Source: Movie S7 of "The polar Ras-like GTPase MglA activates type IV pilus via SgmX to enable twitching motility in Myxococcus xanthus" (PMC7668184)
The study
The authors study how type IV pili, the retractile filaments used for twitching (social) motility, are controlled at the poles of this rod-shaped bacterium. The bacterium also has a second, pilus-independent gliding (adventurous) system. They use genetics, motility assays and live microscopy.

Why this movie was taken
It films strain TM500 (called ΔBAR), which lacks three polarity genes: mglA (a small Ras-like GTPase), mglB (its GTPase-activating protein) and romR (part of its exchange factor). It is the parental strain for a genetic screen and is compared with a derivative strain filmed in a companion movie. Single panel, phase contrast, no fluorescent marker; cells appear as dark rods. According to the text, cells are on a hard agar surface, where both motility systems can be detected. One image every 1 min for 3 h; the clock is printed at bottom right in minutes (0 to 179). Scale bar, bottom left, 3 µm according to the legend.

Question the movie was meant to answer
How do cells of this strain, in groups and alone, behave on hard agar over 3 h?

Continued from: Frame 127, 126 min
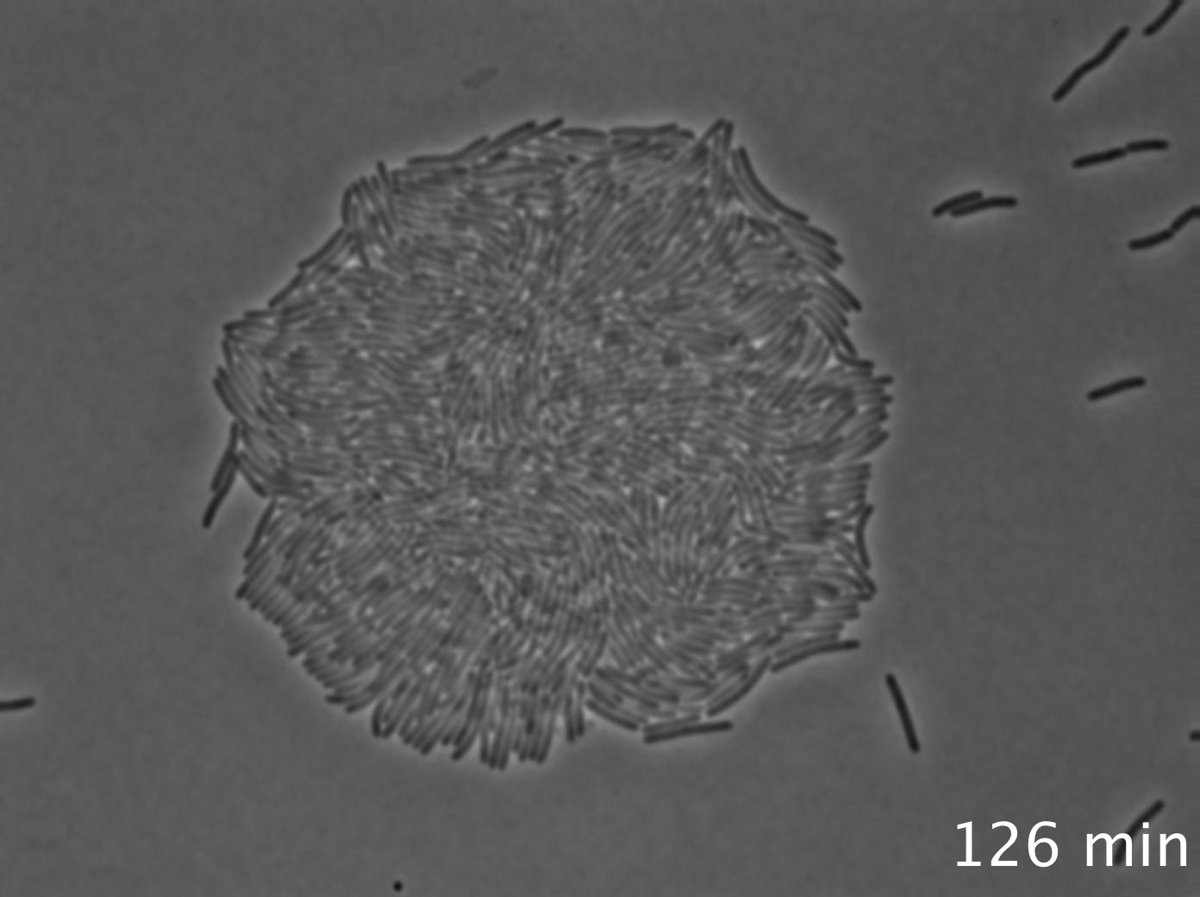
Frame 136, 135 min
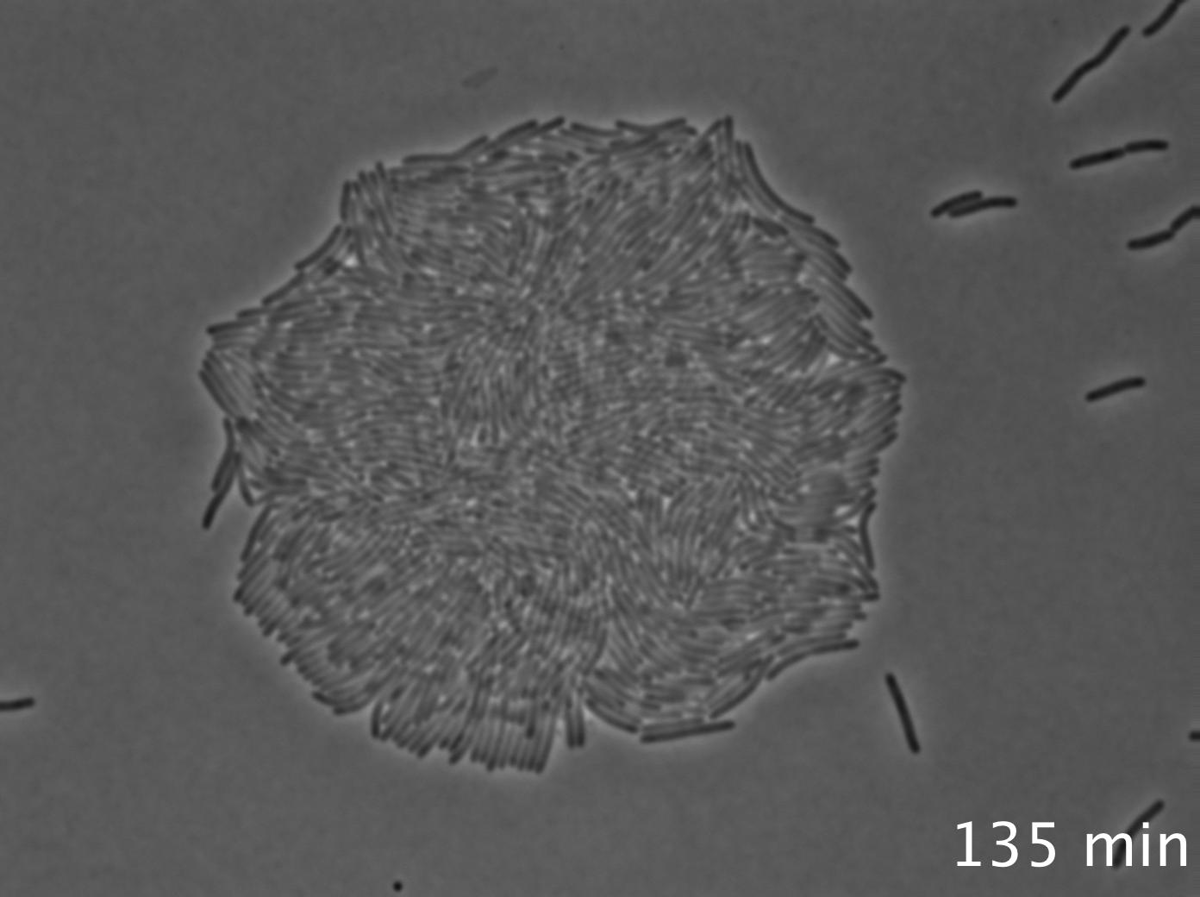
Growth pressure again seems to push part of the group upward as well as outward. Just behind the still-bowed upper daughter, in the row that sprang straight earlier, rods lose their separate outlines by about 128 min, and a smooth patch persists and becomes more distinct, much as happened earlier behind the bundles that became the dome. Cells there are probably tilting or riding over others, another patch of second layer where compressed rods cannot easily escape sideways. In growing Vibrio cholerae biofilms, compression from growth tips surface-bound rods upright (PMC8599862), but phase contrast cannot show height here.

Just above, the dome advances by about a cell width and carries the S-shaped cell's lower end outward. The gap behind that cell widens abruptly between 129 and 130 min as neighbouring rods slip into a staggered row along the edge. Across the group, bundles above the notched loner's daughters advance one to two cell widths, while the outermost daughter stays put.

The distant loners still do not travel, so nothing in this interval requires active motility, though pilus pulls between neighbours remain possible.

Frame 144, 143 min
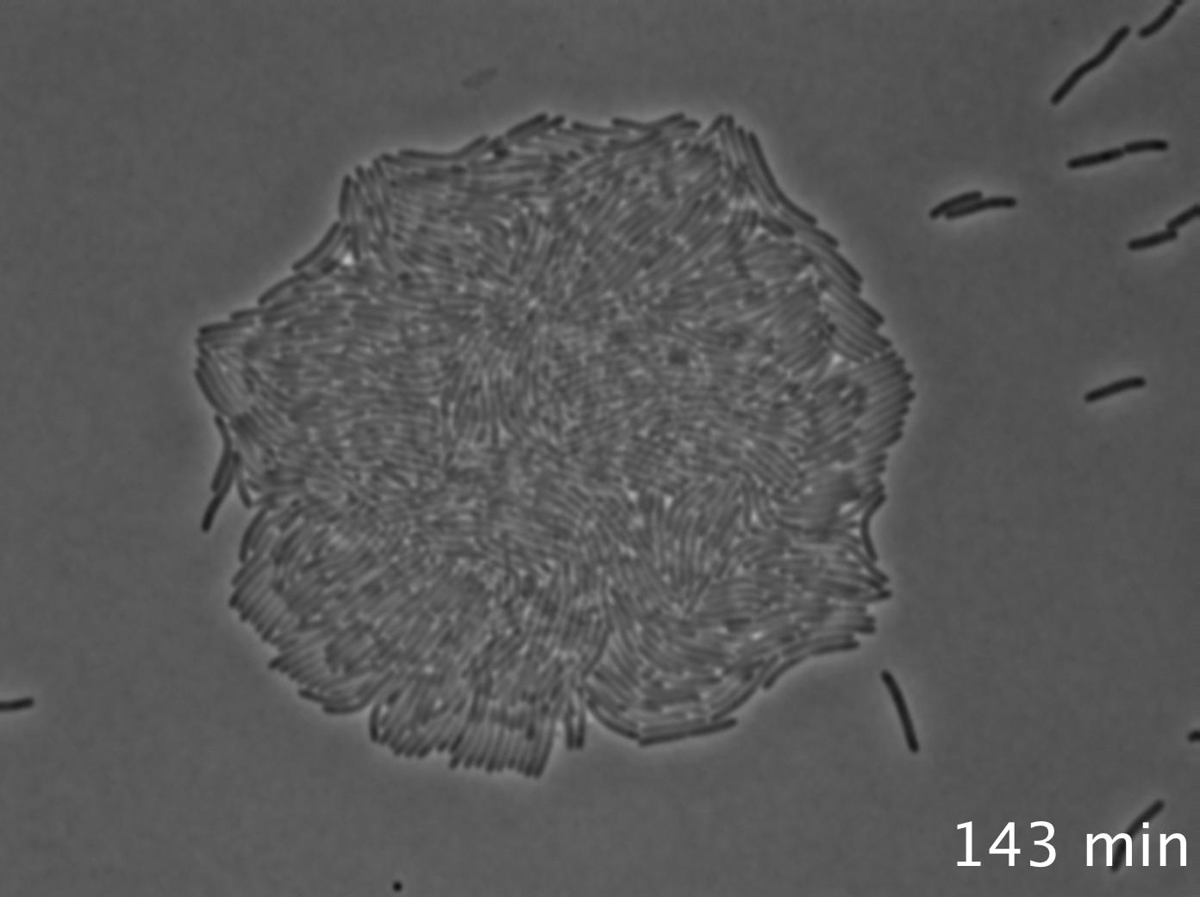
Growth pressure keeps widening the group, and on the margin facing most of the loners part of the dome yields in a quick step. Its upper rods stay staggered around one protruding tip until about 140 min. By 142 min they have swung into a smoother, side-by-side row that largely fills the notch below the S-shaped cell's end. Slow loading followed by slip explains this well, since only neighbouring rods reorient and none leaves the group; a pilus pull between neighbours is still possible.

Below the dome, the upper daughter of the divided edge cell bows more sharply as its ends are carried outward. The smooth patch behind it persists, which supports tilted or overlapping cells rather than a brief fluctuation.

The hinged loner at the field edge now looks divided: its halves stop meeting smoothly and sit offset by 142–143 min, with neither crawling off. Another loner, near the lower corner of the group, curves slightly but does not travel. Across the group, the corner bundles gain about a cell width while the outermost daughter of the notched loner holds its place.

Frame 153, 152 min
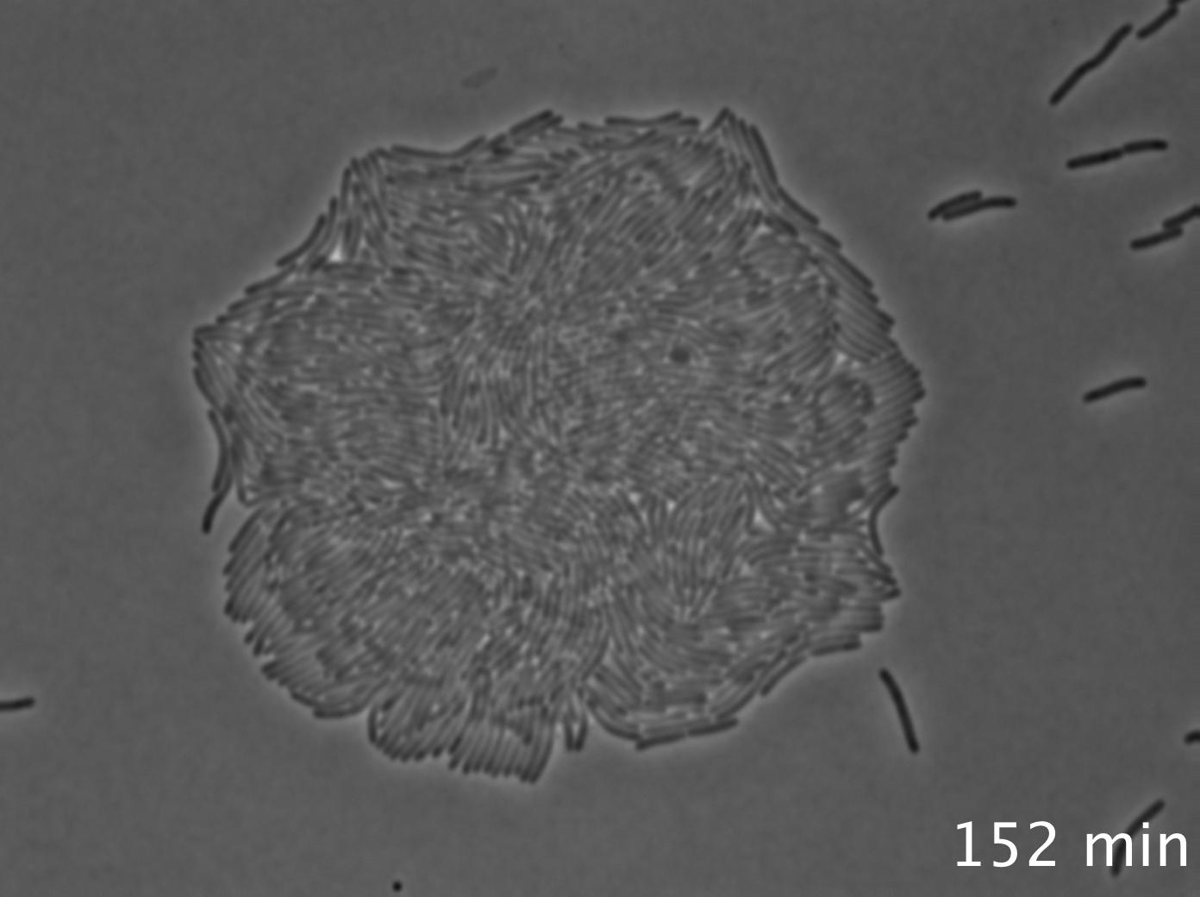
Growth pressure keeps widening the group, and the edge rods fan apart where two aligned patches spread in different directions. Along the margin above the notched loner's daughters, edge rods move out by roughly one cell width. Beside an existing gap in the layer they splay, and the gap narrows and follows them outward, mostly by 148 min. Below those daughters, outward-pointing rods swing into a rounder row, while the dome across the group gains about a cell width.

Deeper inside, a round dark spot sharpens by 152 min. It is probably a cell tilting toward upright or lying over others, though a focus change could exaggerate this. The smooth patch behind the bowed daughter persists.

The outermost daughter of the notched loner bends while its free tip holds position, probably because the advancing group loads its attached end. The newly divided pair at the field edge now overlaps slightly side by side, as growing sisters can when pressing end to end. A pilus pull could also do this, but no loner travels away.

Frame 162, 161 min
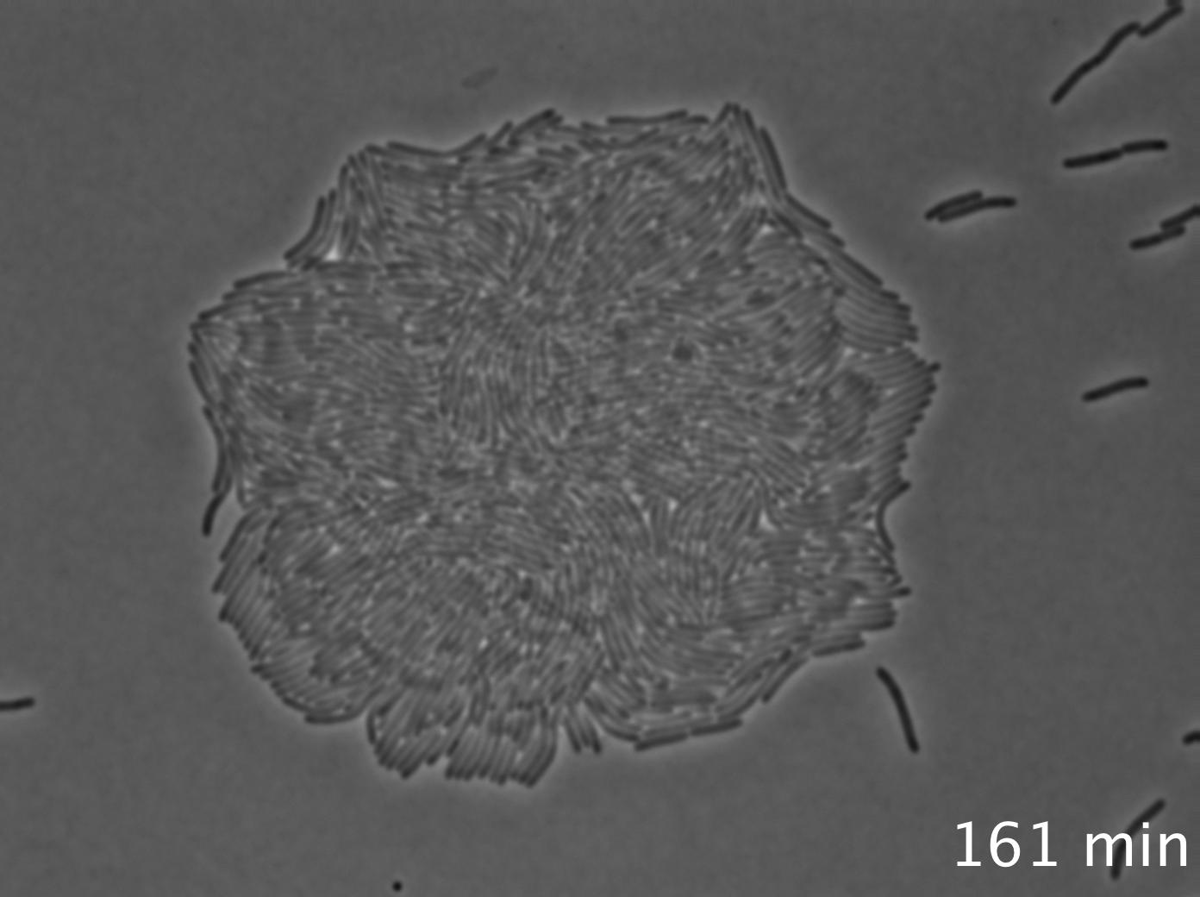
Growth pressure keeps widening the group, and its edge now parts between aligned patches. On the margin facing most of the loners, rods just above the dome swing from lying along the edge to pointing more outward, gaining about a cell width. They do not merge with the dome: a narrow cleft sharpens between the two patches, and by 160 min one rod tip protrudes from the dome beside it. Lengthwise slip under load fits, though a pilus pull is possible. The upper daughter below stays pinned as its upper end is carried outward.

Across the group, above the notched loner's daughters, edge rods also separate into two bundles, opening a notch by about 160 min.

Inside, the round dark spot persists and several fainter ones join it from about 156 min, probably more cells tilting or overlapping as crowding rises.

The loners do not travel. Some lengthen slightly, and one near the field corner now almost meets its neighbour end to end, as growth in place would produce.

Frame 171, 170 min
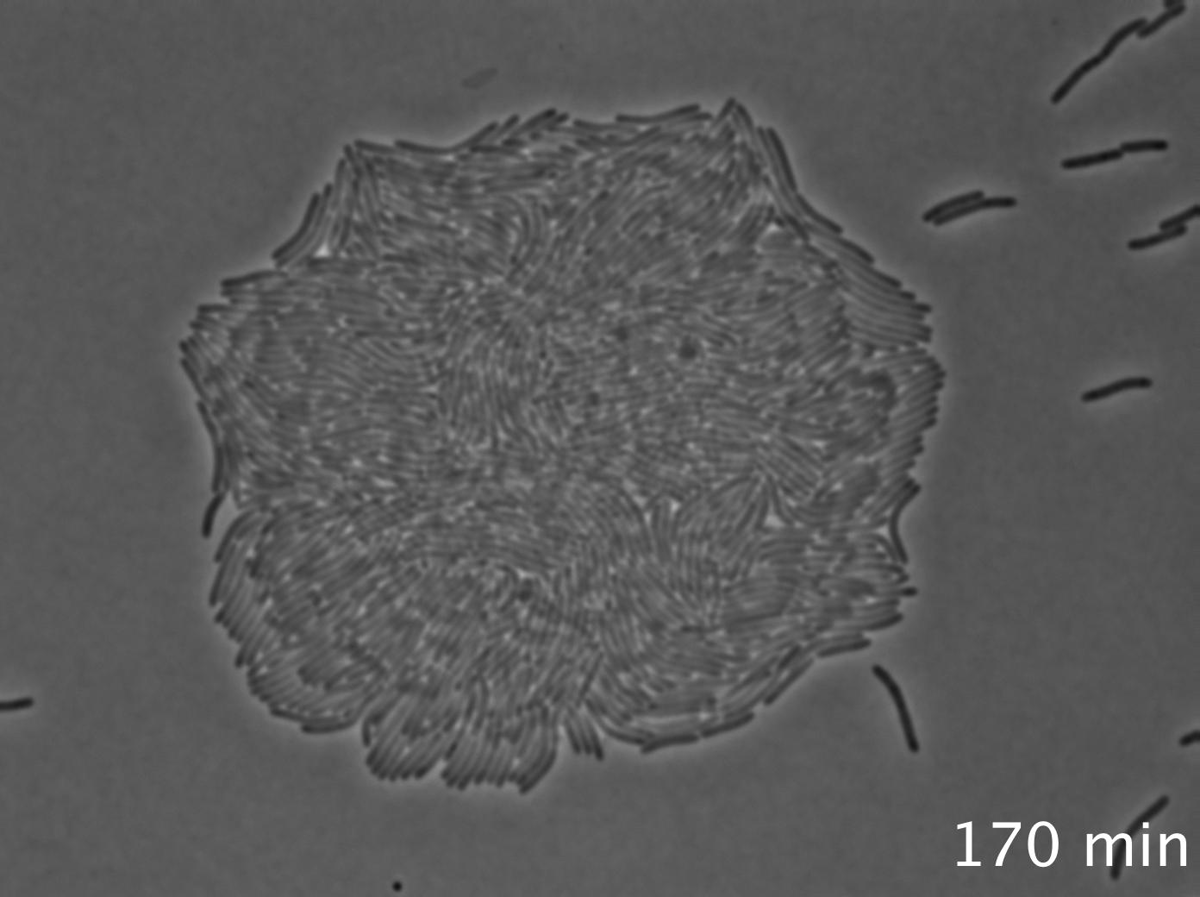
The crowded group now seems to be spreading a second layer outward as well as thickening. The dark patch just behind the dome was already bordered by a curved rim that had advanced more slowly than the cell margin. From about 162–164 min this rim sharpens and speeds up: by 170 min it has moved outward by roughly two cell widths, while the dome's margin gains only about one. A border outrunning the edge of the layer fits rods squeezed up and sliding over the basal layer, where the pressed edge row gives less room. Phase contrast shows darkness rather than height, so the overlap remains probable.

Along the dome, the rod that protruded near the cleft is again level with its neighbours, and the bowed daughter below is carried outward still curved. Across the group, edge rods above the notched loner's daughters become staggered as that corner advances about a cell width.

The loners do not travel; a few lengthen slightly at most. Growth pressure still explains this, though pilus pulls between touching cells are not excluded.

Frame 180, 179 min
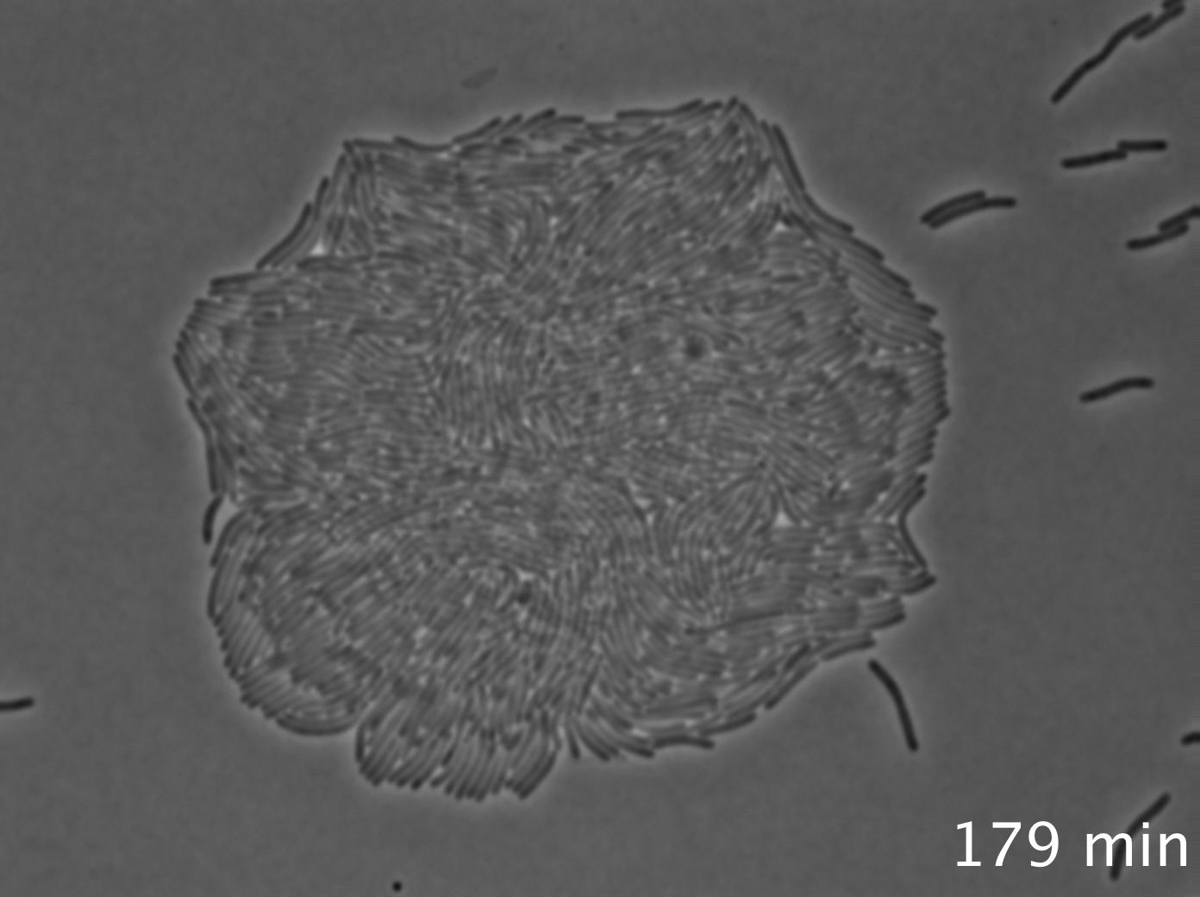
The group ends the movie still spreading and probably still stacking, with no cell leaving it. In the lobe below the notched loner's daughters, the darker region just behind the edge row sharpens by about 174 min and then widens inward. The outer rods meanwhile swing into a smoother row that gains about a cell width at most. This resembles the patch behind the dome, so another probable overlap has formed where edge rods lie across the path of expansion. Beside it, two outward-pointing bundles splay, and the cleft between them closes by about 176–178 min.

Across the group, the lower end of the bowed edge cell is carried outward with its neighbours, mostly by 173 min, while its middle lags.

Away from the group, the pair of sisters that divided before 90 min stops meeting end to end: their touching poles slip past each other by about 174 min, as growth against a pinned partner could produce, and neither leaves. The other loners only lengthen. Over 3 h, cells lacking the polarity switch grow and divide but do not visibly travel alone. Growth pressure and slip account for most of the group's spreading, though brief back-and-forth shifts of touching cells leave room for unproductive pilus pulls.

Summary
Myxococcus xanthus normally uses the MglA–MglB–RomR switch to activate pili and gliding at the leading pole. Lacking that switch, these cells grow and divide in place. At 0 min they form a cohesive, mostly single-layered group of small aligned patches, with about a dozen cells outside it. Over 3 h the group's area increases 1.7-fold, faster in the last hour than in the first, and isolated cells lengthen by about a third to a half, also mostly late. Elongating rods probably load stress that is released by slipping, bending and fanning at the edge, as at 61–63, 119–120 and 140–142 min. A loner divides by 86–88 min, and a bowed edge cell becomes two between about 95 and 114 min. The margin, which advances about 4 µm on average, reaches several neighbouring loners without their moving to meet it. Probable overlaps develop behind edge rows from about 31 min, and more extensively from 63–66 min. No cell crawls out of the group.

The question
The movie answers the behavioural question clearly: on hard agar, lone cells do not visibly travel, and grouped cells rearrange locally without leaving. Distant loners keep their sites for 3 h while lengthening and dividing.

The companion movie of the derivative strain, at the same scale and timing, shows what is missing. There, streams of aligned cells leave the group and advance about 20 µm in 88 min; here the edge gains at most about 3 µm in that time. Loners there also stay put until the streams reach them, so the telling difference is in the groups.

The mechanism is only partly answered. Growth fits most of the spreading, but not two reversible shifts: a bundle that flips back and forth at 27–30 min, and a newly divided cell that slides toward its sister and back, up to 0.75 µm, between 82 and about 100 min. In other work, about a third of cells lacking only MglA still bear pili, though they show no pilus-driven movement (PMC7519303), so residual, unproductive pulls are plausible here. Unlabelled cells cannot show them, and without wild type these two movies cannot assign the immobility to a particular missing gene.

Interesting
Only touching cells made those reversible shifts; tracked isolated rods took no such steps. Pili pulling and letting go, or elastic slipping against adhesive neighbours, could explain them. Deleting pilA in this strain, and separately blocking exopolysaccharide, would test this. The same test would show why sisters often shift from end to end to side by side, as at 142–148 and by 174 min.

The group widens by about 40% along one axis but only about 15% across it. I am fairly sure of the anisotropy, less of its cause. Cell alignment could direct growth pressure, or the agar could be strained: in other work M. xanthus spreads preferentially at right angles to compression of its substrate (PMC5554183). The group's area also outgrows the isolated cells: at 150 min it is up about 50%, their projected areas about 15–40%. Faster growth inside or looser packing could explain this, and overlapping cells would make the gap larger. Segmenting cells and tracking elongation in many groups would help.

Overlaps seem to begin behind edge rods lying across the expansion path (135, 170, 179 min). The edge may act as a barrier that promotes stacking. In motile M. xanthus, layers form at defects in cell alignment (PMC11754464), so growth alone might use the same sites. My confidence is moderate, because phase contrast lacks height. Confocal stacks of membrane-labelled cells could test it.

